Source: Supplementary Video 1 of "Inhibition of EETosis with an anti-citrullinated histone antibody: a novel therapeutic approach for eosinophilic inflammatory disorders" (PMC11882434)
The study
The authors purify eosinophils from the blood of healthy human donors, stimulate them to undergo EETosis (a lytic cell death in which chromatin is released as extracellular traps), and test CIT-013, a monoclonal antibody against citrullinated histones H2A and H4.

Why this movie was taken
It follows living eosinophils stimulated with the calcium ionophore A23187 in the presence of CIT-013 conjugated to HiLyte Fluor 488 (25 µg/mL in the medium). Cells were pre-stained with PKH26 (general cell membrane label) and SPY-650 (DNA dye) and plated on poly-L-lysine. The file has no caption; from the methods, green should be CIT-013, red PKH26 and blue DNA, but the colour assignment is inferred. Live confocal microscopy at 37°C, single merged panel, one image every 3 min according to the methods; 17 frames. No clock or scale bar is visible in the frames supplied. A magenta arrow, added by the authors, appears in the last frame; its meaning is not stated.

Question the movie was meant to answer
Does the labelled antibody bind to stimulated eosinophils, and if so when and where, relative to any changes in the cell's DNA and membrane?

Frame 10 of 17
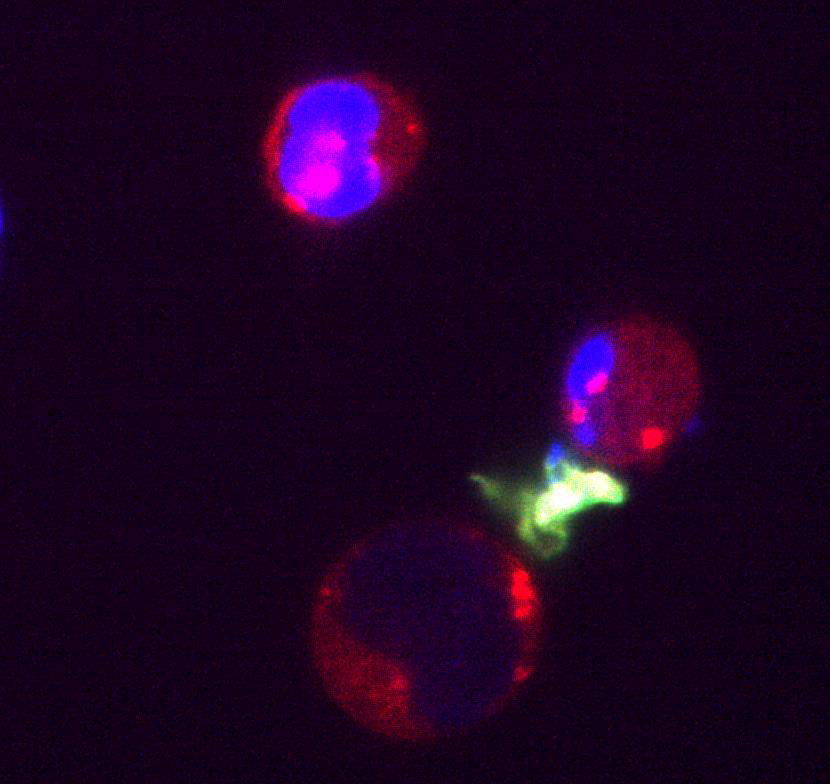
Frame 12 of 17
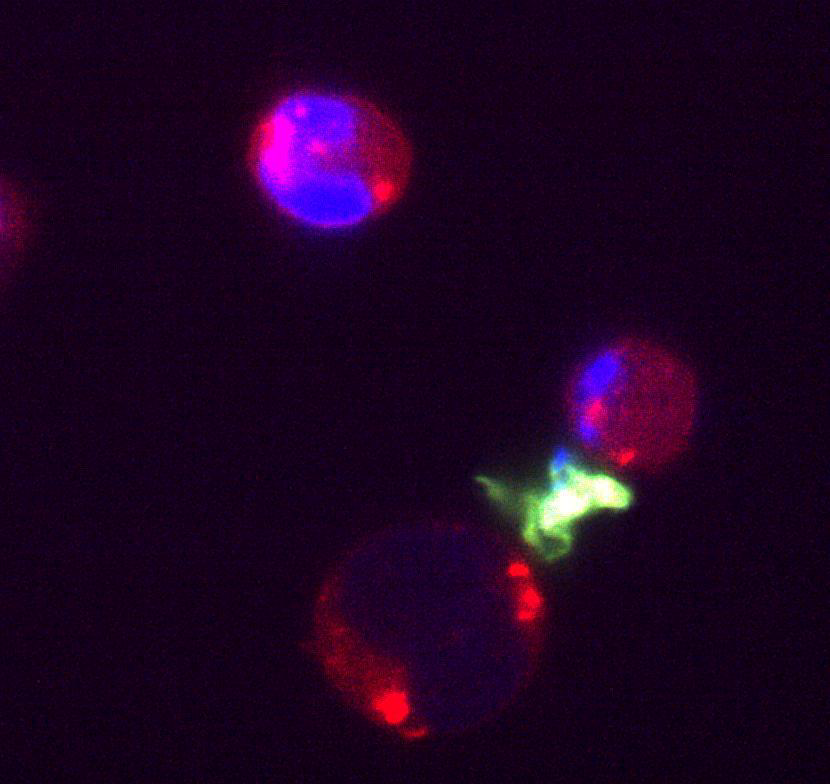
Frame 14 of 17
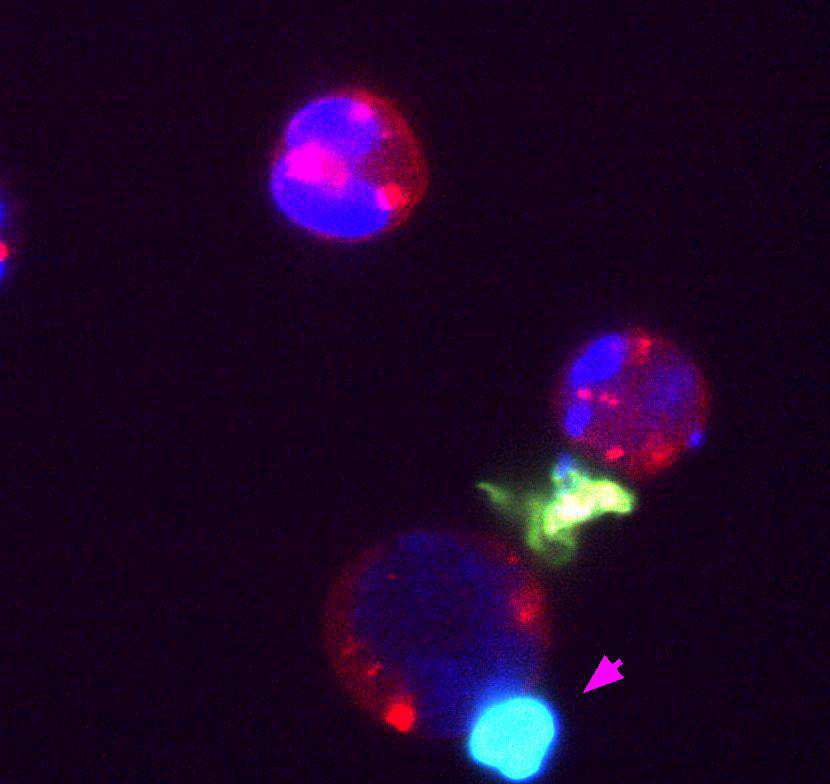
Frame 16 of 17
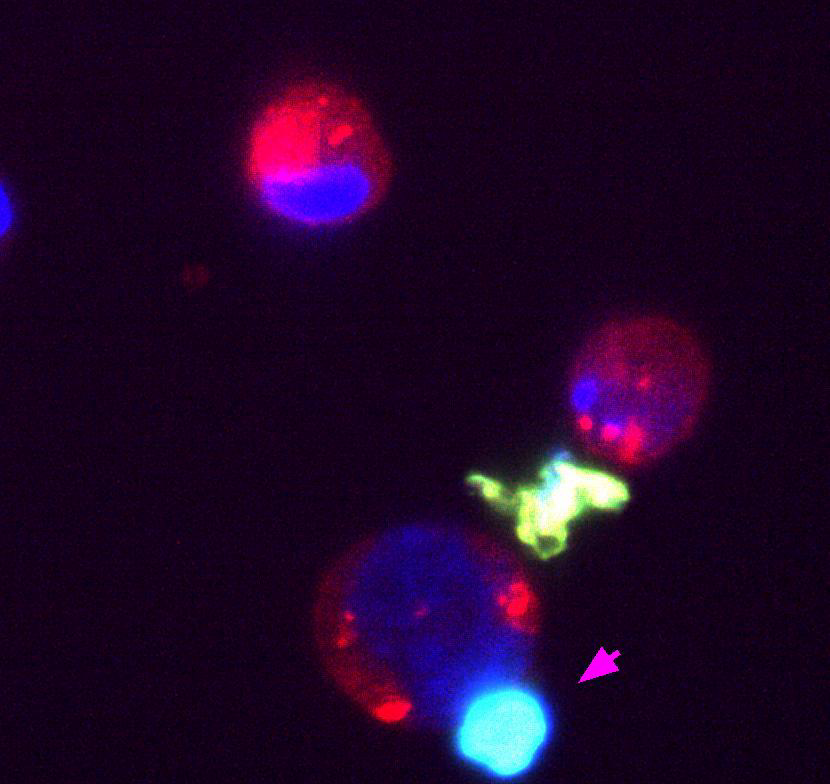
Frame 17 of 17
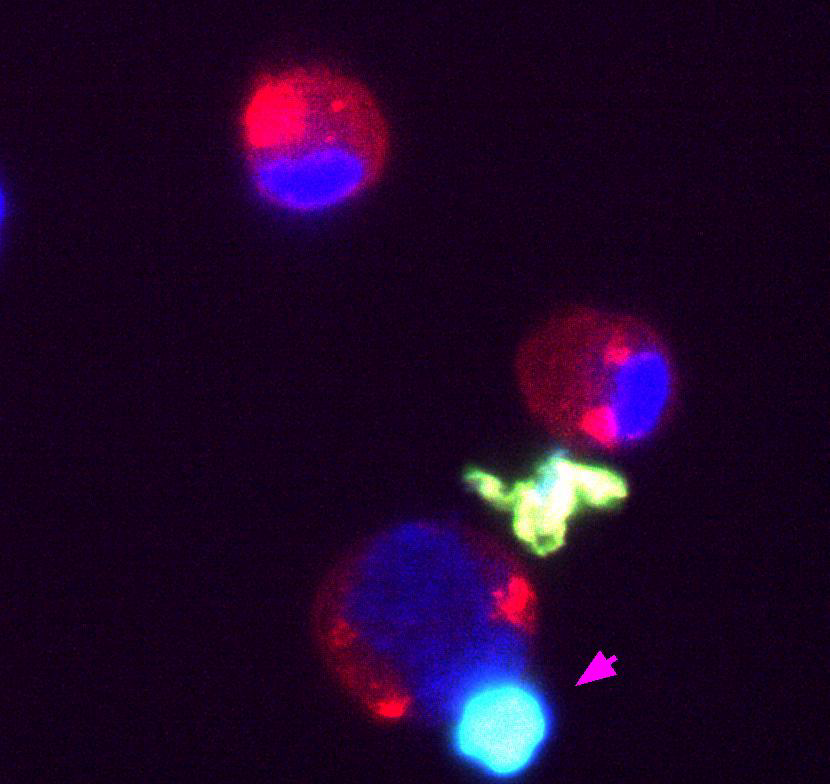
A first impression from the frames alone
The body is fully CIT-013-positive and lobed on first appearance, with no visible binding phase. Seen: no body in frame 12. In frame 13 it is intensely stained for DNA and antibody across its whole area, and the notes record no CIT-013 rise in the next 3 min. Its outline is clover-like at first and rounder by frames 16-17. Inference: newly exposed dense chromatin might be expected to label from its surface inward, so full labelling within one interval suggests either very fast access or chromatin exposed and labelled elsewhere that drifted in. A lobed outline also fits a condensed granulocyte nucleus. Against this, it stays fixed to the margin and the large cell's interior DNA brightens from the same frame. Display saturation could hide a rim or gradual filling. Which reading is right decides whether the movie shows binding at release.

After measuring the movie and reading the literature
Antibody-coated DNA bursts from cell within one frame
In the single event filmed, a dying eosinophil most likely ruptured between two images about three minutes apart and pushed out a lump of DNA already bright with antibody when first seen; the picture is too saturated to show how the antibody got in.

What cannot be tested comes first. The body is clipped in green and blue, nothing was imaged between frames 12 and 13, and there is one event in one plane. The movie therefore cannot time the binding or show its direction.

An eosinophil undergoing trap-forming death rounds its nucleus, lets chromatin spread inside the cell, then ruptures. The large cell follows that order: a compact disc of DNA in frames 8-9, faint DNA signal through most of the cell in 10-12, then in frame 13 a compact, strongly CIT-013-positive body at its margin.

The first reader is right that the body is bright throughout when first seen. Its footprint had no green in frame 12 (0.73 against 0.61) and 200.6 in frame 13. But 89% of it is near the display ceiling, so 'no binding phase' describes the display. Haze outside the body rises a little from 13 to 14, and so does the control mass. The body gets rounder (eccentricity 0.54 to 0.30) without a change in solidity.

Did it come out of this cell or drift in? Two signs favour this cell: a DNA gradient running from body into cell, and interior DNA signal, flat until frame 12, rising from frame 13 to 111.4 by frame 17 while background and the top cell do not follow. Three facts lean the other way or are neutral: the body is about 6 px from the field edge, its clipped DNA sum exceeds the earlier cell slice, and joint movement is only field drift. I put release from this cell at about 80%. Rupture and extrusion are inferred. An order-of-magnitude estimate says antibody could arrive this fast.

Unsaturated red in the body moves from rim to core (1.31 to 0.80), with steady edge sharpness. It does not scale with green, and the old mass does not repeat it, so it is not evidence of antibody filling inward. Chromatin left in the cell is only weakly green, although this too rises slightly (1.08 to 1.64). In the paper's Fig. 5B, 3 of 3 cells carry antibody on chromatin at or within the remnant, which speaks against a general plug.

The paper already reports binding after membrane rupture, citing this movie, and its legend says what the arrow marks. Fig. 5A stage 3 shows the same geometry, and 1 of 4 control-IgG cells shows a similar unlabelled body. The event is ordinary for this study; only the frame-by-frame detail in one cell is added.

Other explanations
1. Chromatin labelled elsewhere drifted in and stuck; about 12%. For: close to the lower field edge; already labelled; clipped DNA sum 1.38e6 against about 4.1e5 for the cell in frame 12. Body and cell moving together does not help, as the field drifts. Against: DNA gradient into the cell and interior brightening from the same frame. The budget is weak because dye access changes at rupture.
2. Body present out of plane and revealed by focus; about 4%. Against: no haze in frame 12, although the old mass stayed visible in 17 of 17 frames; no focus jump at 12-13.
3. Condensed lobed granulocyte nucleus; counted within rival 1. Against it being this cell's: the nucleus had dispersed before release. A lobed outline is not diagnostic, since the released body in Fig. 5A is lobed too.
4. Red rim-to-core change is spectral bleed of rising antibody. Not likely as sole cause: core red above background rises about fourfold, green haze less than 1.5-fold, and red at fixed green (40-80) rises 5.0 to 9.4. DNA-dye bleed: unlikely, far-interior red stays 32-33 while DNA rises. Focus drift: weakened, green edge width on the free side stays 5.2-5.8 px. PKH26 partition onto chromatin is untested and is my preferred reading.
5. Interior brightening is display gain or haze: against, free background flat at the same distances.
6. Saturation makes the body look 'full': certainly contributes, cannot create the body.

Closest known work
Nearest: PMC11882434 (source; opened in passages, figures, supplement): same event, same conclusion. Left as new: only the frame-by-frame detail in one cell.
PMC8166830 (opened, passages): an anti-citrullinated-histone antibody binds neutrophil pre-NETs and expelled NETs, with a model of NETs protruding through small holes and being bound outside. It also describes binding to chromatin still inside cells. Neutrophils; the binding images are of fixed material.
PMC6138659 (opened, passages): live neutrophils, chromatin fills the cell and ruptures the membrane, also with ionophore; no such antibody.
PMC7930393 (opened, passages): eosinophil nuclear envelope and membrane rupture by electron microscopy.
The source's reference 30 (CIT-013 in neutrophils) did not come up in my searches and was not read.

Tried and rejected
Green radial profiles to find filling: clipped near 252, uninformative. DNA budget: defeated by clipping and changing dye access; the numbers lean against my reading. Co-movement as proof of attachment: rejected, the old mass shifts in step, e.g. -8.6, -6.5 px at 15-16. Red as a stand-in for antibody: rejected, red and green haze do not scale together. Rim-to-core red as a general feature of labelled chromatin: not seen in the old mass. Halo as total antibody: control wobbles by a similar amount. Focus drift as cause of the red change: edge width steady. An earlier draft called the footprint change ten-fold; it is 0.73 to 200.6.

